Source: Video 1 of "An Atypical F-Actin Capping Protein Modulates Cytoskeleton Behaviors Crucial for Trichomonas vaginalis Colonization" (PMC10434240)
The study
The authors compare isolates of the parasite T. vaginalis that differ in how readily they attach to surfaces, and study how actin and a putative actin-binding protein relate to the parasite's shape, attachment and movement.

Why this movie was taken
It is part of the basic description of how parasites behave beside host cells. Untransfected trophozoites (the feeding, dividing form) of the TH17 isolate are co-cultured with human vaginal epithelial cells (hVECs, VK2/E6E7 line) in a glass-bottom dish. A companion movie shows another isolate, T1. Single-panel, phase-contrast imaging on an inverted microscope (40x objective); no fluorescent marker and no drug. The printed clock runs from 0 to 3600 sec. The video legend gives one frame per 30 s; the methods say 15 s. No scale bar is visible, and the frames carry no labels telling parasites from hVECs. The software logo at top left is not data.

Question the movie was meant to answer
What do trophozoites of this isolate do over time, in shape, position and contact with the glass and hVECs?

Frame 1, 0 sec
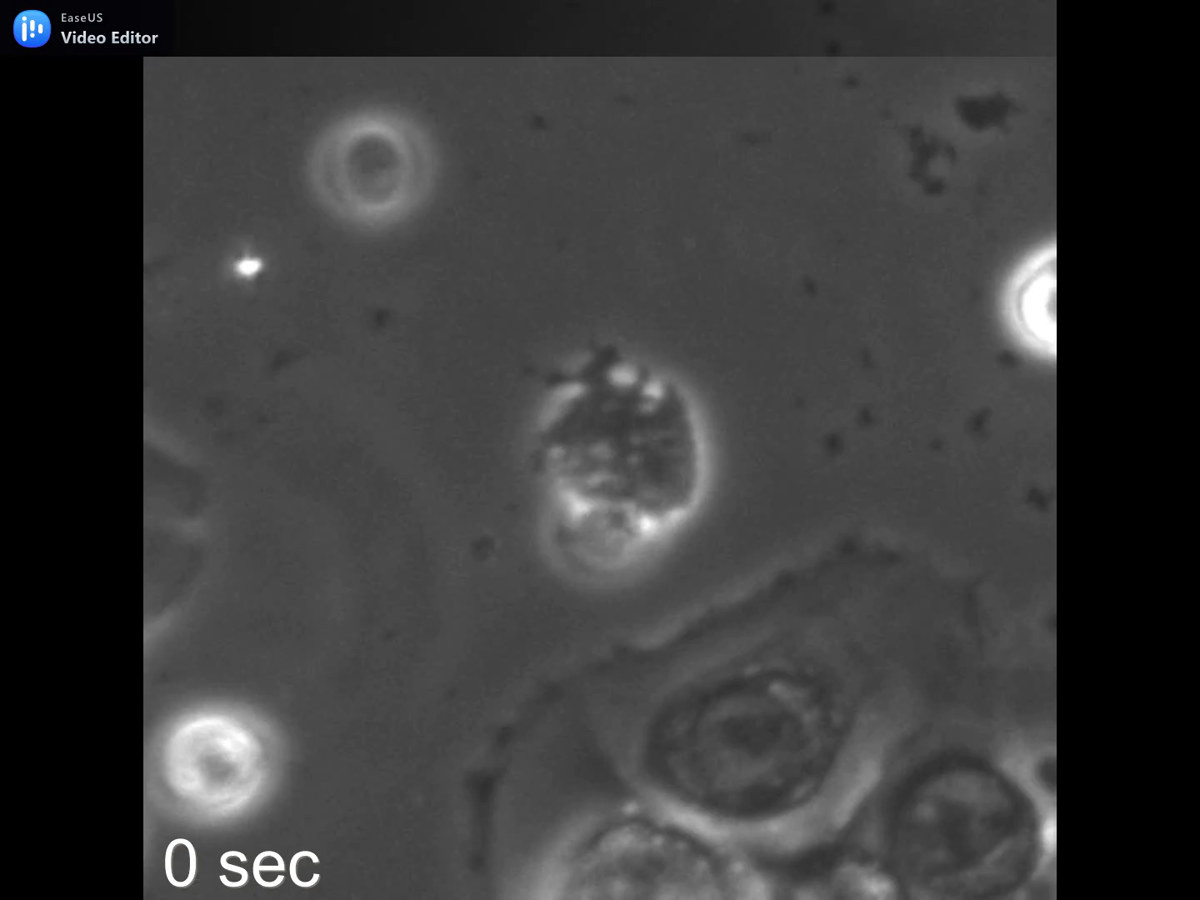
This co-culture pairs a flagellated parasite with the epithelium it infects. In other work, *Trichomonas vaginalis* trophozoites swim as ovoid cells using four anterior flagella and a fifth along an undulating membrane. On contact with a surface, adherent isolates such as TH17 remodel their actin, flatten into an amoeboid form and crawl [PMC9810166]. The movie asks how far TH17 trophozoites make that switch over an hour, and what they do beside vaginal epithelial cells.

At the start, the epithelial cells at the lower right are attached and clustered. One spreads a thin, ruffle-edged, gently convex lamella around a thick central region that holds its nucleus, so its adhesion looks intact. The compact, phase-bright cells scattered over the open glass are a little over half as long as that nucleus, so they are probably rounded trophozoites, thick and weakly attached; detached epithelial cells would probably be larger. No flagella are resolved.

The granular cell in the centre, with a smooth, clear protrusion facing the lamella, is harder to place. It is nearly twice as wide as the rounded cells, so it may be a rounded, blebbing epithelial cell, a trophozoite already flattening, or a parasite pressed against another cell. It has not visibly touched the lamella. Movement and shape change should help identify it.

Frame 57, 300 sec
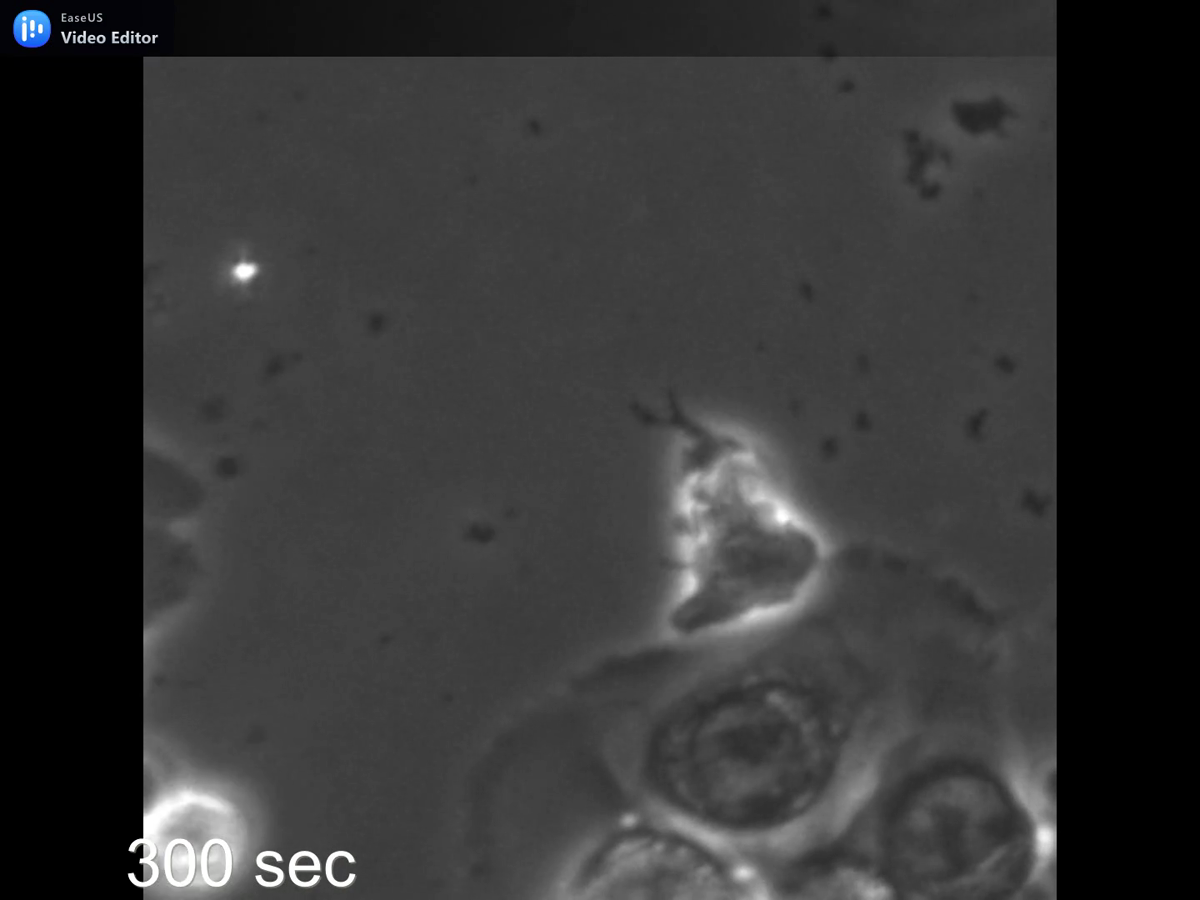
The granular cell breaks symmetry and crawls to the epithelial cell. At first it stays in place while its rounded protrusion shifts around the margin, from the side facing the lamella to the opposite side. This suggests a travelling bleb or lobe in a cortex without a fixed front, though a smaller cell carried along its edge could look similar. The granular cell then moves most of a body diameter, mainly in the second half of the interval, and becomes triangular, with a broad, smooth front meeting the lamella and thin, branched strands behind. Actin-driven protrusion with rear contraction probably powers this, the strands being retraction fibres or adherent debris.

Such directed crawling favours an amoeboid trophozoite over a passively blebbing epithelial cell, but does not settle its identity. Two rounded cells leave the field, supporting weak attachment. The lamella remains spread; contact or overlap is visible, but not damage.

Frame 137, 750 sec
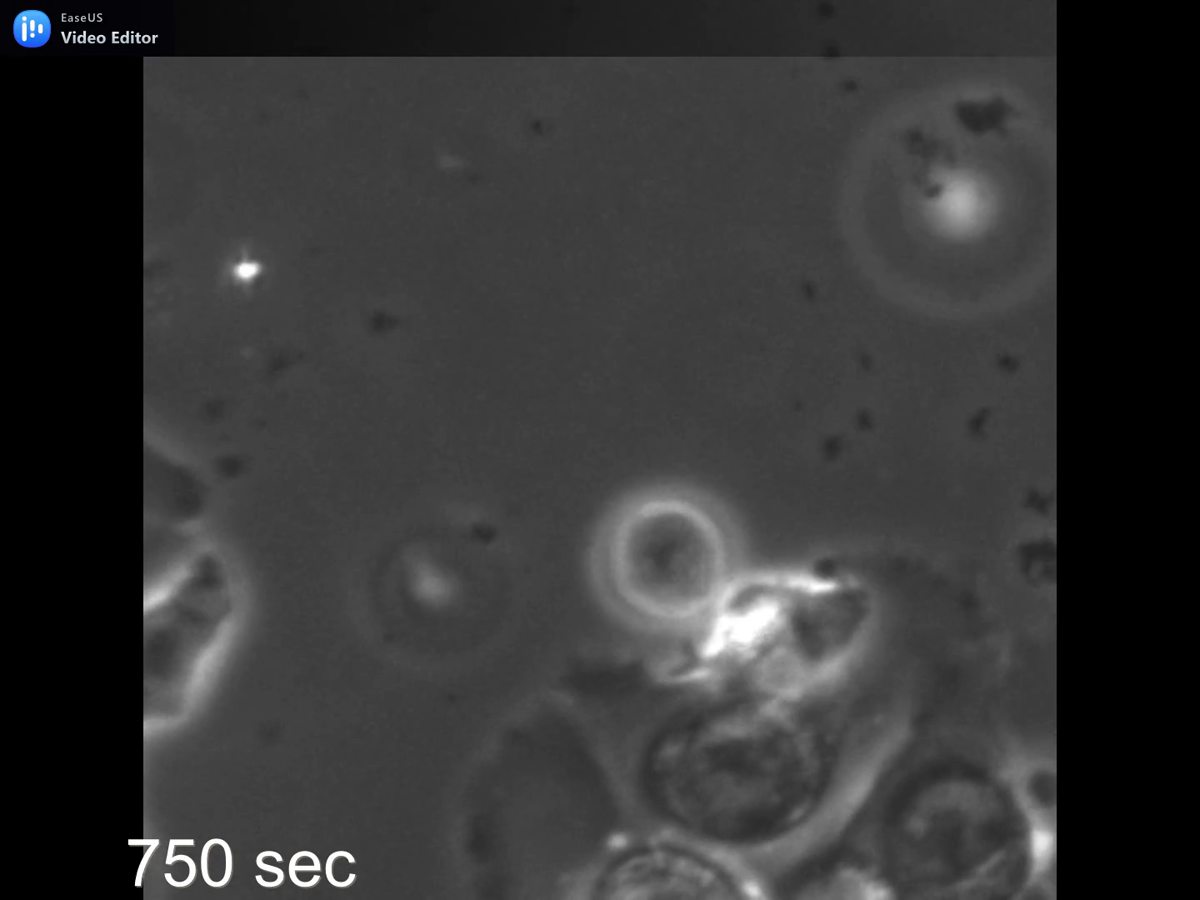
The granular cell completes its approach and works its way onto the epithelial cell's margin. It first spreads a broad crescent-shaped front toward the nucleus while its rear narrows to one strand. The strand is then pulled in or released, and the cell lies elongated along the lamella. Because the strand travelled with the cell, it was probably a contractile tail rather than debris fixed to the glass. This front-rear polarity, probably actin-driven, strengthens the case for an amoeboid trophozoite.

Translocation then slows, but the cell keeps reshaping, and it overlaps the edge of the nuclear region before compacting toward the far side of the lamella. Phase-bright bodies come and go over it: a ringed body on its outer edge, then a pair of bright balls, then a smooth, pale globe. Some are probably small rounded cells sitting on it, although thick lobes of its own would look similar. Phase contrast cannot show whether it lies above or beneath the host cell. The lamella stays spread, with no clear damage.

Rounded cells come and go, several above focus, consistent with drifting or swimming trophozoites; one now touches the granular cell. A second granular, smooth-edged cell has moved in beside the cells at the left margin.

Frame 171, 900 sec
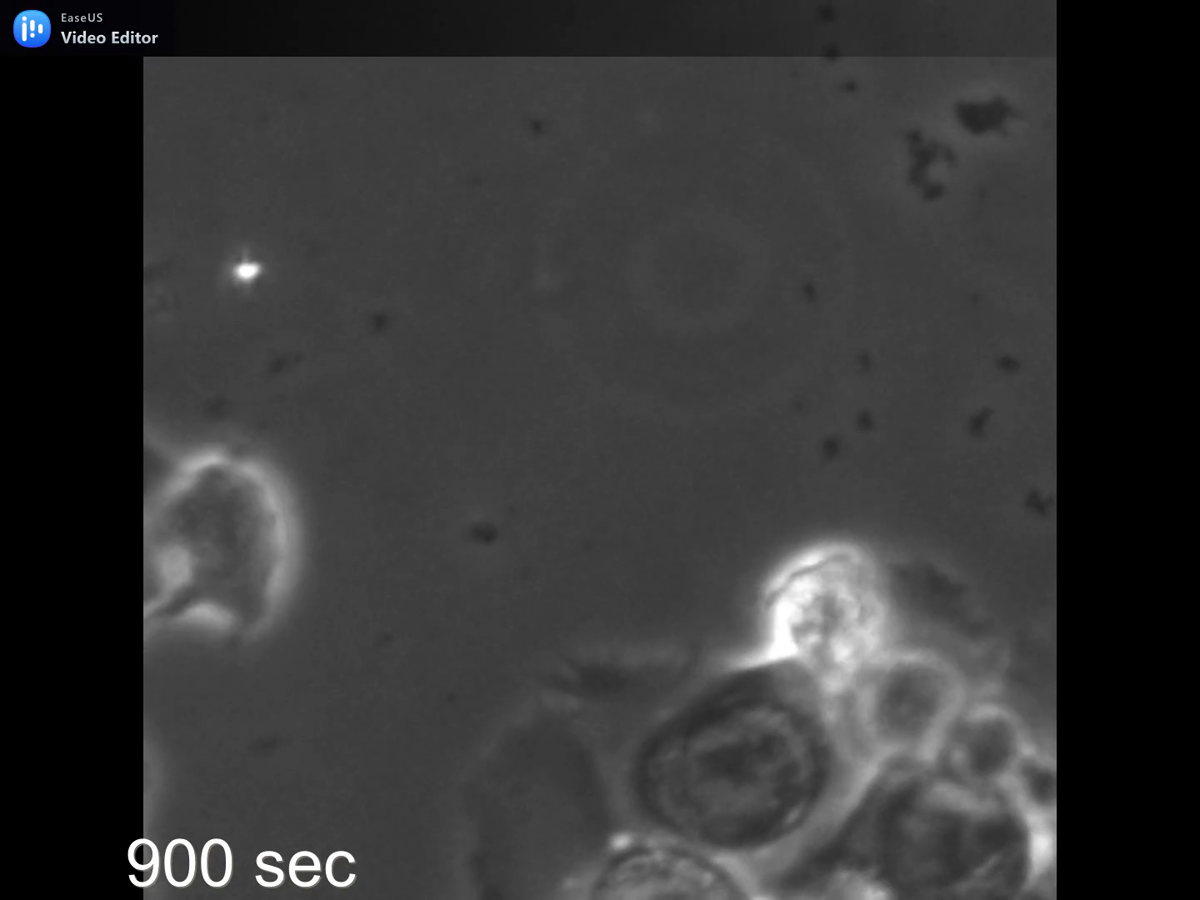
The granular cell holds its place on the host margin while rounded cells land on and beside it. A thick, bright ball with out-of-focus rings covers it first, just after the rounded cell touched it, and within one recording step the granular cell is again visible as a low, dark arch with a narrow foot at the lamella's edge. At the end a mottled bright body again fills the arch. The arch's rim and foot remain traceable, so cells settling on top explain the bright phases better than repeated rounding, although some contraction of the granular cell could add to them. The persistent foot suggests a lasting adhesion.

Two or three rounded cells settle in a row along the border between neighbouring epithelial cells, appearing as the first ball clears, and most stay, shifting slightly. They are probably trophozoites that have made contact without spreading.

The second granular cell crawls onto open glass with a broad, smooth front and a concave, pointed rear, so this polarity does not require host contact. The epithelial cell stays attached, but the region between its nucleus and the foot darkens and its edge sharpens, perhaps from local thickening or tension; no rupture is visible.

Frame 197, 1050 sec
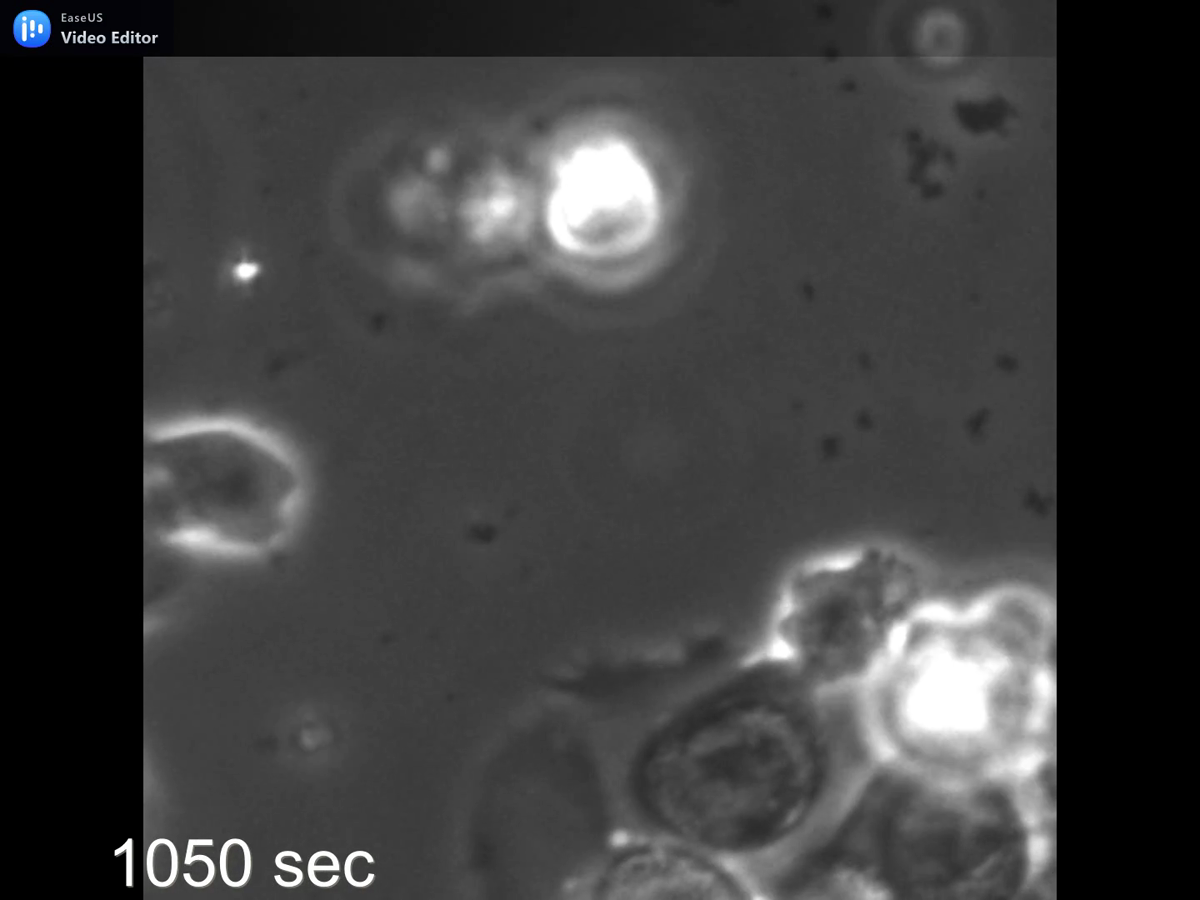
The granular cell flattens and holds its place on the epithelial margin while thick, phase-bright material comes and goes around it. Its body becomes a thin, dark granular sheet, still anchored at the same foot. A bright mass leans on it, resolves for a time into rounded bodies reaching above focus, bunches again, then is gone from that side. These are probably loosely attached trophozoites, though large lobes of the granular cell are possible.

The rounded cells on the epithelial border leave early, so their contact was reversible. Later a bright, multi-lobed clump covers part of that border and touches the granular cell, while another clump appears over open glass. Their sudden arrival suggests that clumps drift or swim in rather than assemble in place.

The second granular cell loses its concave, pointed rear and narrows into a blunt lobe with little net advance. The epithelial nucleus and visible lamella stay in place, with no clear damage.

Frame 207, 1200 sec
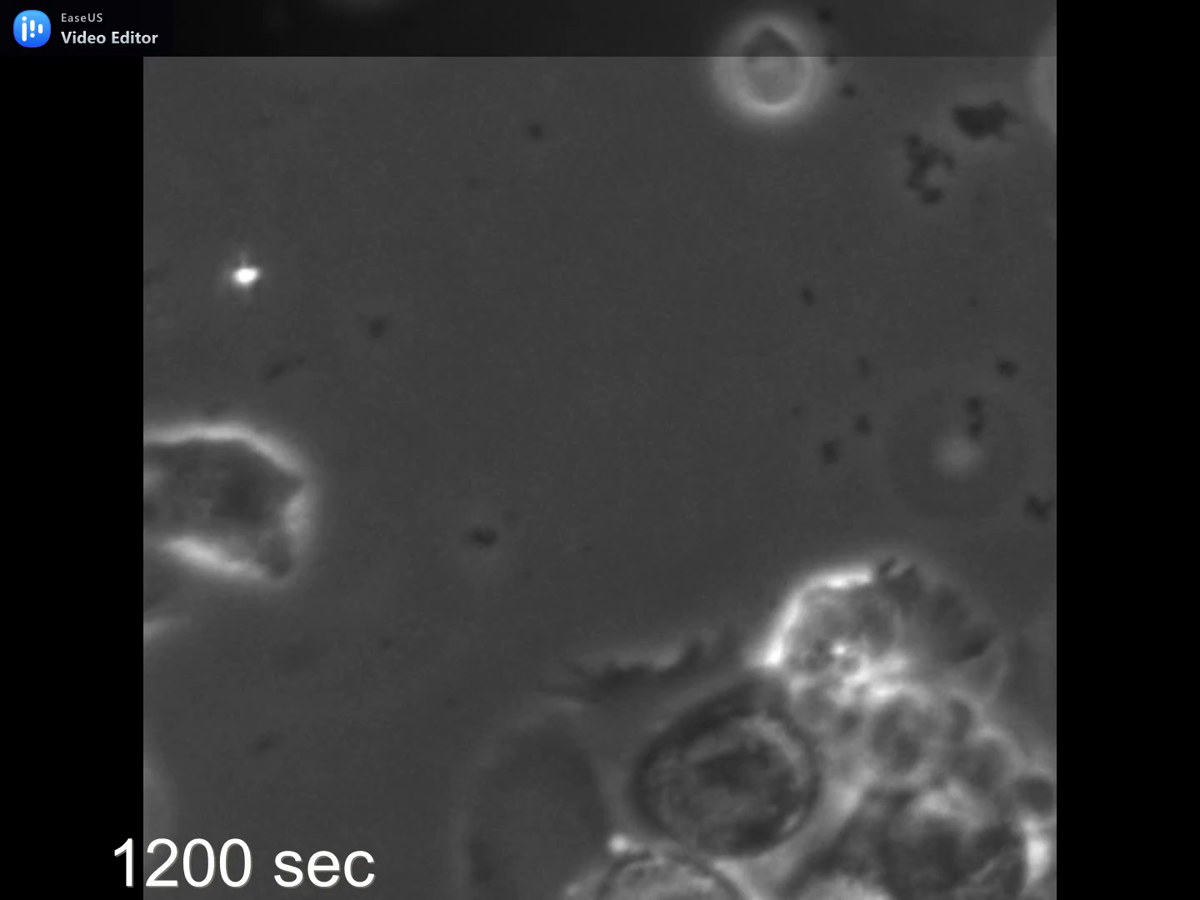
The granular cell stays anchored at its foot as the clump beside it clears. A thin, dark sheet with a serrated edge comes into view beyond its body on the side away from the foot. This edge lies where the epithelial lamella's outer tip was already visible before the clump arrived, so it is most likely host lamella uncovered again, not a new protrusion of the granular cell. A compact bright spot over the granular cell fades, either because a thick lobe flattens or an overlying cell leaves.

The open-glass clump leaves abruptly, so it was barely attached. The bright clump on the epithelial border also goes, revealing a row of flatter rounded bodies; these may be trophozoites left in contact or epithelial blebs, and the clump could have hidden them before.

The second granular cell broadens its blunt lobe into an angular front, with little advance. The epithelial nucleus and the part of the lamella on the foot's side stay in place, without visible rupture.

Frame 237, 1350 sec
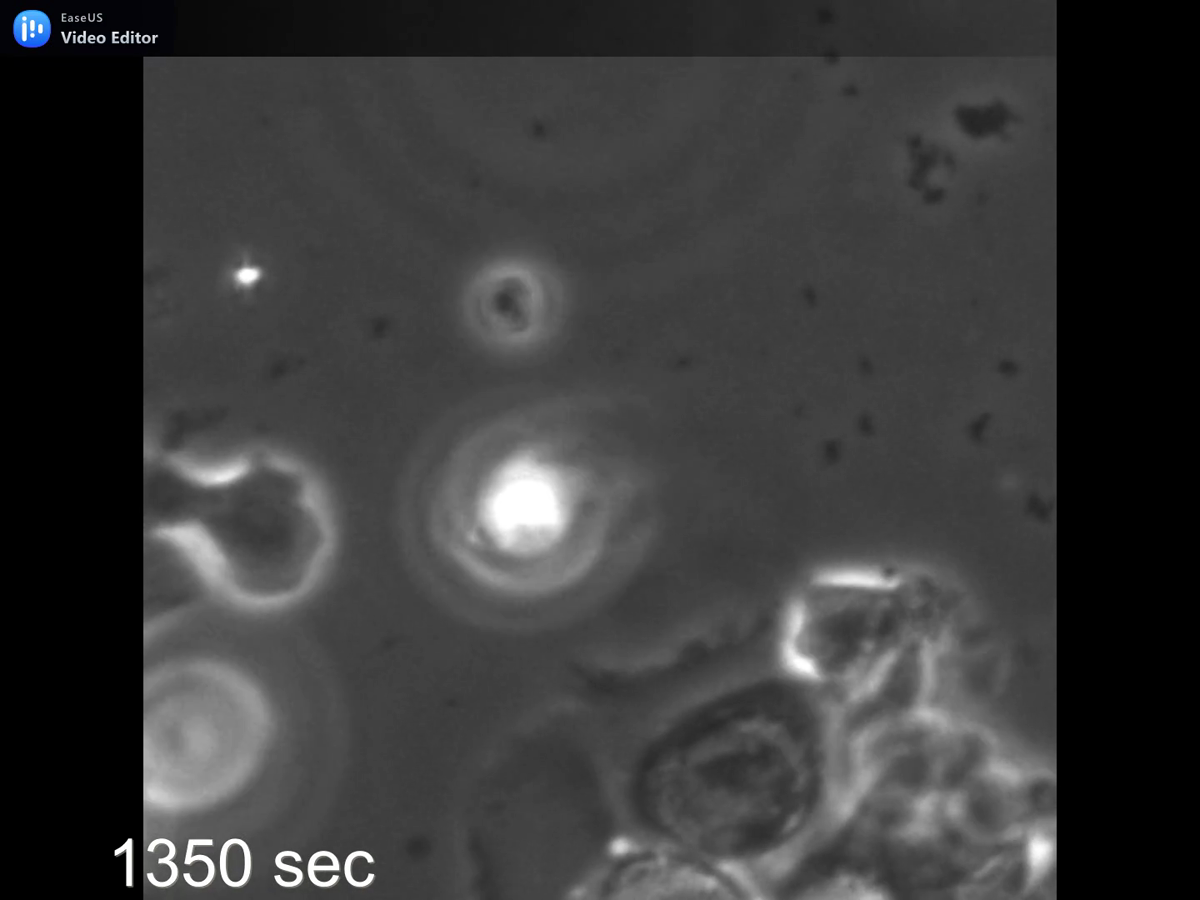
The second granular cell now builds a distinct front and rear: its leading lobe rounds out and advances slightly while the body behind it narrows into a neck. The narrowing comes mainly in the second half, with bright, probably thick edges beside the neck. Actin-driven spreading in front with cortical contraction behind would explain this; a body held back by adhesion beyond the field is another possibility. A neck alone does not indicate division.

The granular cell on the host margin compacts into a blocky body. Late on, mottled granular material at its outer side lies against the host's serrated lamellar tip and partly hides it, and the foot draws back slightly, so the anchorage there is less fixed than it seemed. A gap opens toward the row of rounded bodies, crossed by thin strands that may be retraction fibres or stretched contacts.

Rounded cells appear and vanish over the glass, several above focus, still swimming or drifting rather than spreading. The epithelial nucleus and the visible lamella keep their place.

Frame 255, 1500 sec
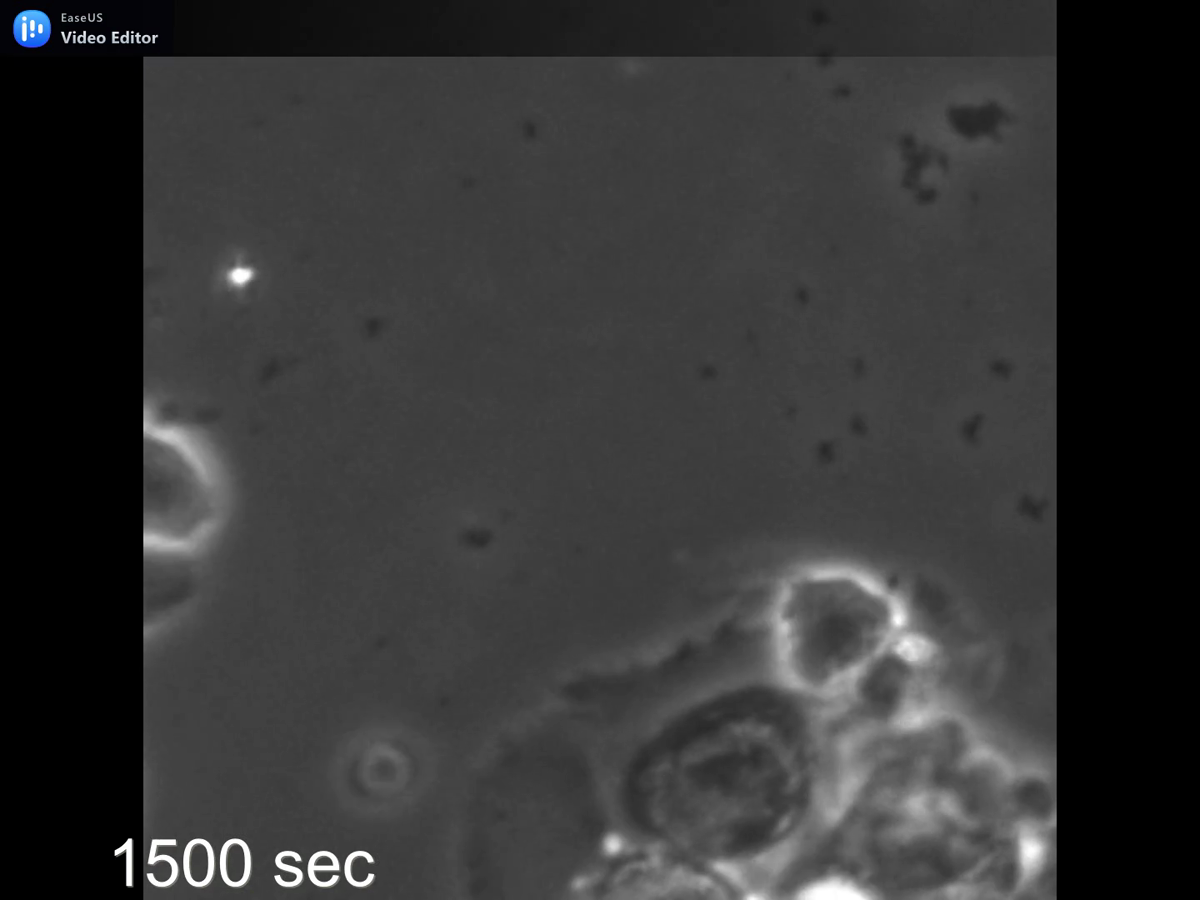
The second granular cell now reverses, drawing the lobe it had been extending back toward the cell margin at the edge of the field. Its neck disappears first, as lobe and neck become a straight-sided arm, which weakens the idea of division. The arm then tapers behind a thin, dark tip, and finally only a smooth, rounded end remains in view. The dark tip is probably the last flat patch adhering to the glass while cortical contraction pulls the thicker body back, so the former front becomes a trailing tail. The front-rear polarity noted earlier was therefore short-lived.

The granular cell on the host margin holds its place and stays blocky for most of the interval, then rounds up late with a bright, continuous rim, probably thickening as its cortex contracts. A small bright body appears beside it, perhaps a bleb or a loosely attached cell.

Rounded cells pass over or beside the epithelium without lasting attachment. The epithelial lamella remains spread.

